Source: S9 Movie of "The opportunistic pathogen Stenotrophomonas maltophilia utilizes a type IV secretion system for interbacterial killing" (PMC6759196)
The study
The authors examine a type IV secretion system (T4SS) of the opportunistic bacterium Stenotrophomonas maltophilia K279a, related to one in the plant pathogen Xanthomonas citri, and test what role it has in encounters with other bacteria.

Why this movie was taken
It is one of a set of co-cultures pairing S. maltophilia and X. citri strains with or without a working T4SS. Here, by caption and file order, both are T4SS-proficient: wild-type S. maltophilia (no fluorescent label, dark in phase contrast) and X. citri-GFP (green; GFP is a transcriptional fusion driven by the virB7 promoter, so it marks the species). A related movie uses S. maltophilia ΔvirD4 instead; the frames alone do not rule it out. Single panel, phase contrast overlaid with GFP; cells pressed between agar and cover glass at 28 °C. One frame every 15 min, printed clock 00:00 to 04:30 (hours:minutes), 19 frames. Scale bar 5 µm. Arrows are the authors' annotations: white for X. citri cells, yellow for S. maltophilia cells.

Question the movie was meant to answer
What happens to cells of each species over time, when in contact with the other species and when not?

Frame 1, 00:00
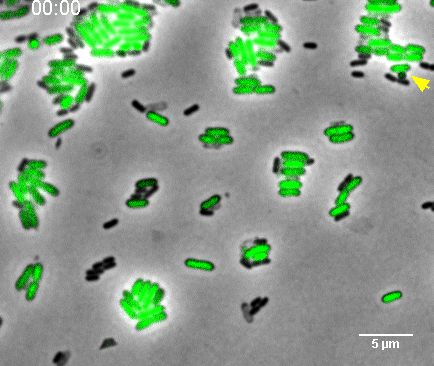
Two species of rod-shaped bacteria are pressed into one layer, so cells that touch can attack each other. Both carry a T4SS, a machine spanning the cell envelope. In Xanthomonas, other work shows that the coupling ATPase VirD4 recruits toxic effectors, many of which attack peptidoglycan or membranes, for delivery into a touching neighbour (PMC6536674). Immunity proteins bind the producer's own effectors and stop them harming it. The experiment asks whether contact with the other species, rather than simply sharing the agar, decides which cells die when both sides are armed.

At the start, X. citri, the larger rods expressing GFP from the virB7 promoter, lie singly, in small groups and in packed microcolonies. GFP reports T4SS gene expression and identity, not secretion. The shorter, unlabelled S. maltophilia line several colony edges, as at the yellow arrow, so the two species already touch, while isolated cells and same-species groups provide comparisons without contact.

Most cells of both species look intact, but damage has probably begun before imaging. One X. citri beside S. maltophilia is already a bright, GFP-filled sphere, as if its rod-shaping wall had failed. A few pale grey remnants, one wedged between an S. maltophilia rod and an X. citri cell, are probably lysed cells that have lost cytoplasm; a ghost without GFP could be either species.

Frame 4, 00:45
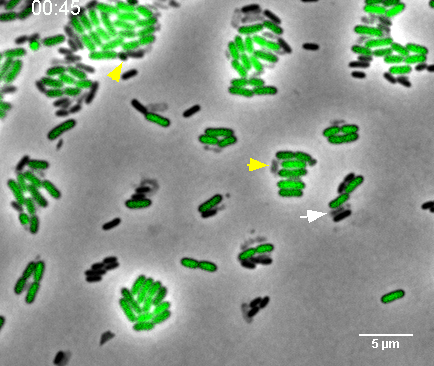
Both species are now killing each other where they touch. Several X. citri cells bordering S. maltophilia have lost GFP and phase density together, so their envelopes have burst and spilled cytoplasm. One below a small chain goes from bright rod to pale remnant between 00:30 and 00:45, while its S. maltophilia neighbour stays dense. S. maltophilia cells fade to ghosts too, including one against a stacked X. citri group. In one small cluster, an X. citri cell shortens and rounds by 00:15, the adjacent S. maltophilia lyses by 00:30, and the X. citri is a ghost by 00:45. Other X. citri round up without bursting: a rod beside S. maltophilia at the tip of a colony is a compact body by 00:30 (white arrow) and still holds its GFP at 00:45, as does the sphere present from the start. Rounding that precedes lysis fits a weakened peptidoglycan wall, probably from injected effectors, though delivery itself is invisible.

Isolated S. maltophilia and the X. citri-only microcolony stay intact, and a lone X. citri rod divides, arguing against general starvation or a freely diffusing toxin. GFP dims even in these cells, probably through bleaching, so dimming alone does not mean death.

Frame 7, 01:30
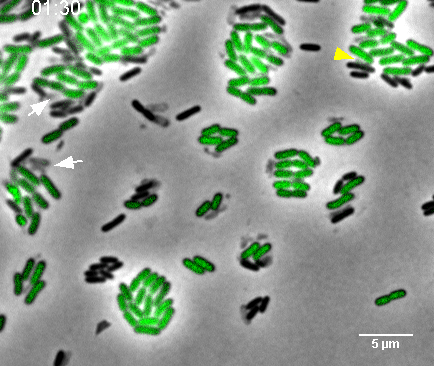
Killing continues in both directions, one touching cell at a time, and the survivors keep growing. The X. citri cell joined end to end with an S. maltophilia rod still has GFP at 00:45 but is a ghost by 01:00. Its neighbour stays dense, lengthens and is constricting by 01:30, so killing did not stop it growing. Two more X. citri cells lyse beside S. maltophilia by 01:30. In the other direction, the S. maltophilia lying along a single X. citri rod fades by 01:00, and that X. citri then divides; another S. maltophilia, against the large central X. citri colony, fades by 01:15.

Loss of density within one 15-min step fits sudden envelope rupture, but rupture can come long after damage. The X. citri sphere beside S. maltophilia, which had kept its GFP for at least 45 min, is gone by 01:00, while the rounded cell at the colony tip still holds GFP at 01:30. Contact is not immediately lethal either: one X. citri divides while touching live S. maltophilia, perhaps reflecting chance in delivery or dose.

Isolated cells of both species elongate, and lone X. citri rods constrict, strengthening the case for contact-dependent killing. These frames alone cannot assign it to the T4SS.

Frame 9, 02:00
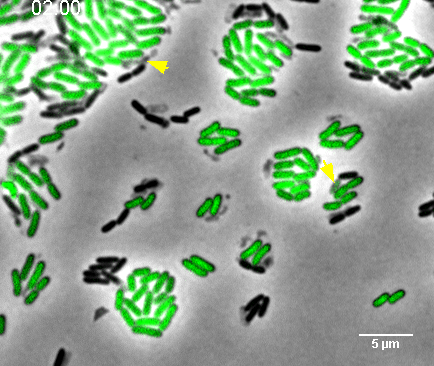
The two species keep killing each other one neighbour at a time, and growth brings new cells into reach. By 01:45, X. citri cells touching S. maltophilia have burst: one between crowded colonies loses GFP and density in a single step, and another goes from the top edge of the central colony. By 02:00, the X. citri that had rounded at a colony tip by 00:30 is a remnant, after holding its GFP for at least 75 min. Its wall had probably failed long before its membrane gave way, and the S. maltophilia beside it has meanwhile lengthened.

X. citri kills just as selectively. The S. maltophilia touching an X. citri pair is a ghost by 01:45, while the next S. maltophilia, one cell further out, stays dense and constricts. Likewise, an S. maltophilia flush against the large colony fades by 02:00, while the one just outside divides. That pattern fits short-range delivery.

Survivors then refill the front: a dividing S. maltophilia now reaches the X. citri pair. GFP rises in all X. citri together, so bleaching alone cannot explain the earlier dimming; imaging probably contributes.

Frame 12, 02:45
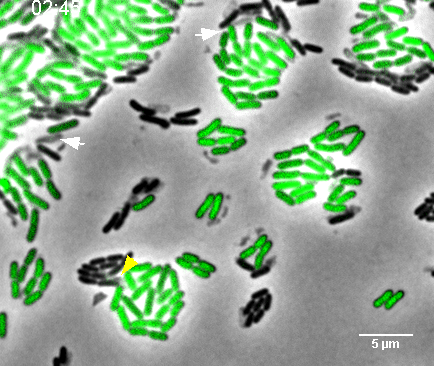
Killing now passes cell by cell along lines of alternating species, because a surviving daughter can strike the next neighbour. Between two X. citri groups, the S. maltophilia touching the lower group fades by 02:30. Its sister, one cell further out, stays dense, and by 02:45 the X. citri rod it touches is a ghost, while the X. citri just beyond keeps its GFP. Likewise, the S. maltophilia that had grown up to the X. citri pair now sits against a ghost, and the other X. citri survives. Such single-cell steps fit short-range delivery better than a spreading toxin.

Both species also lose single cells at colony edges: an X. citri under the S. maltophilia cap by 02:45, and an S. maltophilia at the tip of its microcolony, whose rear cells remain dense.

Away from the other species, S. maltophilia and X. citri groups keep dividing. X. citri colonies growing into one another show no lysis that I can see where only X. citri meet. Immunity proteins could contribute, but in other work wild-type X. citri also spares X. citri mutants that lack immunity proteins, so another protection probably operates between kin (PMC10933484).

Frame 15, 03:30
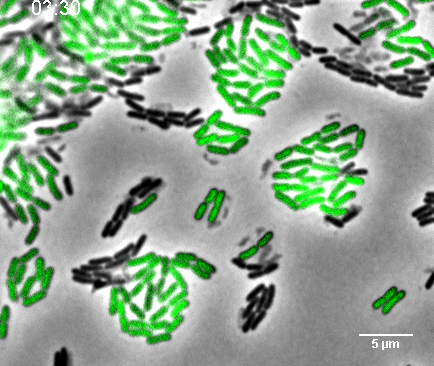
S. maltophilia is now breaking into X. citri territory, and most deaths I can follow in this interval are X. citri. In the colony lined by S. maltophilia, one front cell fades by 03:00, and in the next 15 min at least three more X. citri become a patch of ghosts. A dense, long, GFP-negative rod, probably S. maltophilia, appears among them at 03:15, perhaps having moved in between frames. This front collapses faster than one cell per step, and 15-min sampling cannot show that every victim was touched.

Elsewhere losses remain single. One of three X. citri in the small mixed cluster is a ghost by 03:00. By 03:15, X. citri lyse beside an S. maltophilia wedge where two X. citri groups have merged (white arrow), and at the S. maltophilia microcolony whose tip cell faded earlier. By 03:30 an X. citri touching that wedge has shortened and brightened, and another beside S. maltophilia between crowded colonies is a bright sphere, again as if walls are failing before membranes.

A ghost may also act as a spacer: X. citri and S. maltophilia on opposite sides of one both divide. Another X. citri still survives touching S. maltophilia, so contact alone does not ensure death. Growing S. maltophilia chains have reached a small X. citri group, which remains intact so far.

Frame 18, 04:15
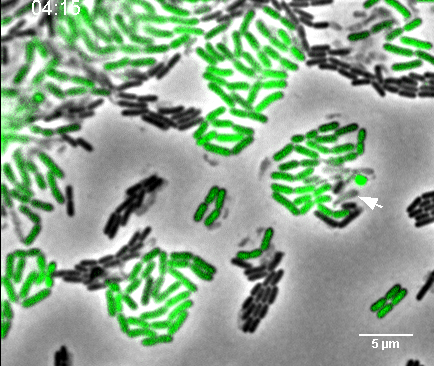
Wall failure and membrane rupture again separate in time, while S. maltophilia opens a second breach. At the wedge in the X. citri colony, the X. citri rod that had shortened becomes a bright sphere by 03:45 (white arrow) and still holds its GFP at 04:15. Its membrane therefore still keeps protein in after the rod-shaping wall has probably failed, although GFP would not report leakage of small molecules. In other work, X. citri damaged by its own lysozyme-like effector also turns from rod to sphere (PMC10933484); the effector acting here remains unseen.

The exchange continues around it. The adjacent S. maltophilia fades by 04:00 (yellow arrow), but a second S. maltophilia rod stays dense among X. citri, and by 04:15 a patch of X. citri ghosts surrounds it and the sphere. The X. citri that had survived along an S. maltophilia chain is a ghost by 04:00, so its survival was only a delay. Elsewhere, one S. maltophilia near X. citri fades while the one beside it divides.

Isolated X. citri and S. maltophilia keep multiplying. The small X. citri group reached earlier remains intact. Another S. maltophilia chain reaches a previously separate X. citri microcolony by 04:15, and one half of the touched X. citri is already compact and bright.

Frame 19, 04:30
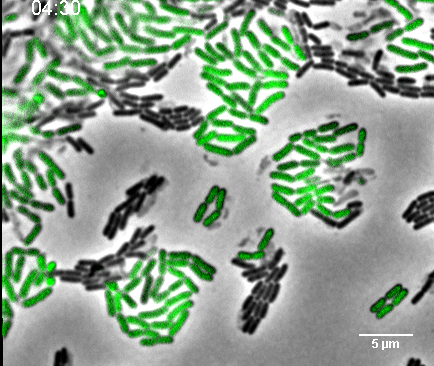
The X. citri sphere finally bursts: after holding its GFP for at least 30 min as a probably wall-deficient cell, it is a small remnant with a trace of signal by 04:30. Like the earlier spheres, it dies in two steps. The S. maltophilia rod beside it stays dense.

The same first step advances elsewhere. Where the S. maltophilia chain reached the X. citri microcolony by 04:15, both halves of the touched X. citri are now compact, bright bodies on either side of the chain's tip, probably the rounding halves of a dividing cell. The cells behind them remain rods. Another X. citri at the end of a chain shortens and brightens. This supports local wall damage following contact, and its first sign comes within about 15 min of visible contact, although neither target has yet lysed. At the large lower colony, an X. citri bordering S. maltophilia loses its GFP and density.

Isolated groups of both species remain intact, and X. citri still survives at some contacts. Over the whole movie, deaths I could follow were mostly at interspecies borders and in both species. Showing that the T4SS is responsible requires the ΔvirD4 comparison.

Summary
Each species carries a T4SS, a machine that in other work delivers toxic effectors into touching neighbours (PMC6536674). Here, killing and growth compete at shared borders. At 00:00 the two species already touch, and a few ghosts and one X. citri sphere hint at earlier attacks. By 00:45, single bordering cells of both species lose phase density, and X. citri loses GFP too, as expected when envelopes rupture. From 01:30 to 02:45 losses continue mostly cell by cell, while survivors divide and reach new victims, so killing passes along lines of alternating species. Between 03:00 and 03:15 S. maltophilia breaks into one X. citri colony, leaving a patch of ghosts, and by 04:15 it opens a second breach. Throughout, some X. citri round up before they burst: one sphere is present from 00:00 to 00:45, another cell holds its GFP from 00:30 to 01:45, and a third from 03:45 to 04:15, consistent with wall failure preceding membrane rupture. New rounding begins at a fresh contact by 04:15. Separate groups keep multiplying throughout; one lone X. citri becomes four cells.

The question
The movie answers what happens to the cells clearly, but their cause only with its companions. In contact, cells of both species die, though not at every contact or after a fixed delay: frames 00:45–02:45 show deaths in both directions, and 03:00–03:30 mainly X. citri losses. Out of contact, both species elongate and divide from 00:00 to 04:30, and X. citri colonies merge without lysis unless S. maltophilia is wedged at the junction. This argues against starvation or a freely diffusing toxin. Sampling every 15 min leaves some contacts unverified, especially in crowded colonies. The companion co-cultures point to the T4SS of the attacker. With S. maltophilia ΔvirD4 against X. citri-GFP, S. maltophilia die but I found no X. citri loss. With X. citri ΔvirB against wild-type S. maltophilia, X. citri die repeatedly. With both systems disabled, cells stay in contact and I saw no lysis. X. citri deaths here therefore fit a T4SS-proficient S. maltophilia, although secretion itself is never seen.

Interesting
1. X. citri seems to die by two routes: some first become bright, GFP-filled spheres, lasting from under 30 min to at least 75 min, while many leave rod-shaped ghosts within one frame. Bright spheres also form in X. citri ΔvirB facing wild-type S. maltophilia. Different effectors, such as wall- versus membrane-targeting ones, or different doses could explain this. Confidence: moderate for the two shapes, low for the cause. Test with single-effector mutants, a fluorescent wall label and a membrane-permeability dye, imaged every minute.

2. Ghosts may shield survivors. X. citri and S. maltophilia on opposite sides of one both divided by 03:30, and elsewhere an X. citri beside remnants grew to four cells. Dead cells could block delivery and slow the exchange. Confidence: low to moderate, from few cases. Test by measuring survival across ghosts versus equal empty gaps.

3. Some X. citri divide while touching S. maltophilia, and one later dies by 04:00. Delivery may be rare, or targets may repair damage. Confidence: high for variable delay, low for mechanism. Test by tracking contact time alongside a fluorescent T4SS component and an envelope-stress reporter.

